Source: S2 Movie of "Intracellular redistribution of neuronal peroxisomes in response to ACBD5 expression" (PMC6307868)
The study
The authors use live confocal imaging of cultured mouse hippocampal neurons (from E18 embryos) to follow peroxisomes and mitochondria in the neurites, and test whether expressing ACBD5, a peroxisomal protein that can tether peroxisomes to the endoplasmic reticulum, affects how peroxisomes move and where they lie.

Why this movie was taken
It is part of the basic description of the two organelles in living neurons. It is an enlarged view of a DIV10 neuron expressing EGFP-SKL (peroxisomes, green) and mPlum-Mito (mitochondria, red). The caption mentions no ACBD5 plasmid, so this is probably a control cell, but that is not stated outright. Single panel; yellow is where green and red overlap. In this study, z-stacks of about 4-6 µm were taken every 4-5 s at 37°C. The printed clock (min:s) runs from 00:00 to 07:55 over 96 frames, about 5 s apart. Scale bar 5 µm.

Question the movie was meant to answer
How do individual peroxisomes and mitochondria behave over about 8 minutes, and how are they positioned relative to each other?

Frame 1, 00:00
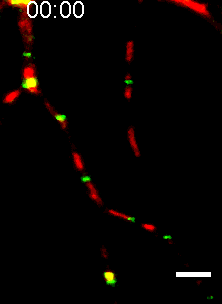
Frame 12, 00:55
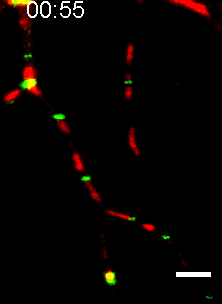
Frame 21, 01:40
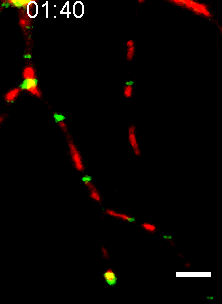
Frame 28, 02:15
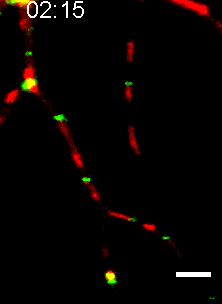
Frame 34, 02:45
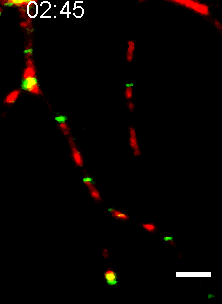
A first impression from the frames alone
Mitochondrial material seems to be relayed one way through a chain of mitochondria in similar-sized packets. Seen: a small piece slips past the peroxisome and joins the short rod (01:15-01:25), the rod sheds a fragment from its opposite end (by 02:35), and the fragment shuttles until it disappears into the next mitochondrion (05:20-05:25). All three steps go the same way along the neurite. By the notes' estimates, the rod gained about 30% and lost about a quarter of its label, so it ends near its starting content. Inference: the rod may act as a relay that returns to a set size, taking in material at one end and releasing a similar amount at the other. In other cells, fusion is often followed by fission, which fits. Two steps in one rod could be coincidence, and overlap without matrix mixing is not excluded.

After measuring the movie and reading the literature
One small mitochondrion probably slips past parked neighbours
In one neurite, what looked like mitochondrial material handed along a chain in equal packets is more simply explained as one small mitochondrion that slides along a parked one, shuttles in the gap and then runs into the next; whether any contents were exchanged was not tested.

Most mitochondria in a neurite are parked and a few small ones move. The first reader saw a piece join a parked rod, a fragment leave the other end, and that fragment vanish into the next mitochondrion, and proposed a relay returning to a set size. The test that would decide, following marked matrix label, cannot be run on this movie. What follows concerns 1 chain in 1 neurite.

The three steps are real. In displayed red, the piece carries about 2,960 units, the rod rises from 9,330 to 12,807 and returns to 9,673 as a 2,891-unit fragment leaves. A neighbouring rod is stable.

Equal amounts are also what one object passing through would give, and two measurements lean that way. If the label had mixed, the rod should brighten evenly; instead the added signal drifts towards the exit end (p = 0.006 over frames 18-26; 0.04 with the conservative null of). This is moderate evidence: 7 of 11 frames favour a packet, 4 do not. Then, in the next mitochondrion, a bright packet is fitted at 129, 142 and 157 px in frames 66-68. Frames 66 and 68 beat every null frame by far, frame 67 barely, and frame 69 favours even brightening. The far tip lies at 152-157 px in 71 of 72 frames and at 161 only in frame 68. A brief stretch of that mitochondrion's own tip could do the same. The fragment reversed twice in the gap, so travel was not strictly one way.

S1 holds 1 clear pass: a dim mitochondrion reaches a parked one, is beyond it within about 12 s, waits and returns. Its signal was lower after the pass (2,602 in one frame, then about 1,370-1,910), so some label transfer, or threshold clipping, is possible. A second S1 sequence, with two arrivals and later exits at the far end, shows no drift after the first arrival and does not discriminate.

A single small mitochondrion sliding past is therefore the best reading (about 70%), with transient fusion next (about 20%) and a set-size relay unlikely (about 7%). What moves it and how the membranes touch are inferred.

The paper mentions frequent fusion and fission and plots a mitochondrial kymograph, but not this event. Both outcomes are known: parked axonal mitochondria fuse with, or are passed by, moving ones; about 1 in 14 contacts in cortical neurons gives fusion, and length-sensitive fission has been proposed; servicing by passing mitochondria has been modelled. Nothing general is left as new. The caution is that brightness gained and lost does not by itself show fusion and fission.

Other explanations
1. Transient ('kiss-and-run') fusion, the piece keeping its bulk but exchanging some matrix label: about 20%. For: known in axons (PMC4705540); possible label loss in the S1 pass. Against: no measurement requires it; rod 9,330 before and 9,673 after is within frame scatter.
2. Full fusion with mixing, then independent far-end fission restoring a set size (first reader's relay): about 7%. For: near-equal amounts in and out; fission commonly follows fusion in neurons; 4 of 11 rod frames do not exclude even brightening. Against: excess drifts towards the exit end; equal amounts are automatic if it is one object; the fragment reverses twice; 1 event cannot show regulation. In S1 the parked target rose from about 4,500 to 8,000 and stayed high for about 24 frames, then split unequally in time, so no prompt return to a set size.
3. Focus, drift, display or splice artefact: about 2%. Against: stable neighbour, conserved rod + piece sum (about 12,300-13,500), no repeated frames.
4. Other, including chance events by different pieces: about 1%.
Gating by the parked peroxisome was not testable; it stayed in place as the piece passed.

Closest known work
Nearest: PMC4705540 (opened in part): in Drosophila larval axons, stationary mitochondria undergo fusion, or combined fusion and fission, with moving ones, supported by bleaching and recovery; others simply pass by; entries without size change or an outgoing track are excluded as indistinguishable from overlap. Same: small mover meets parked mitochondrion, same ambiguity. Differs: fly axon, matrix test present. Left as new here: nothing general; only one more example, in mouse hippocampal neurites.
PMC4798454 (opened, short summary): in neurons fission typically follows fusion and may sense length; only 1 in 14 contacts in cortical neurons gives fusion. Anticipates both the set-size idea and contact without fusion.
PMC8216566 (opened in part): 'Space Station' model of passing mitochondria servicing parked ones by transient fusion; theory.
PMC3359327 (opened in part): paired fusion-fission in HeLa cells and MEFs; not neurites.
PMC3981180 (search abstract only, not opened): pH flashes between contiguous mitochondria without matrix protein exchange.

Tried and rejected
Splice, drift, bleaching and display artefact: not supported. Even brightening of the rod: disfavoured overall, but not in 4 of 11 frames. Even brightening of the next mitochondrion: clearly disfavoured in frames 66 and 68, marginal in 67, favoured in 69. Following the packet after frame 73: failed. S1 join sequence as proof of passing: rejected, no drift after the first arrival. S1 path G numbers in a check came from the wrong path and were redone in checks. S1 path H is crowded and unused.

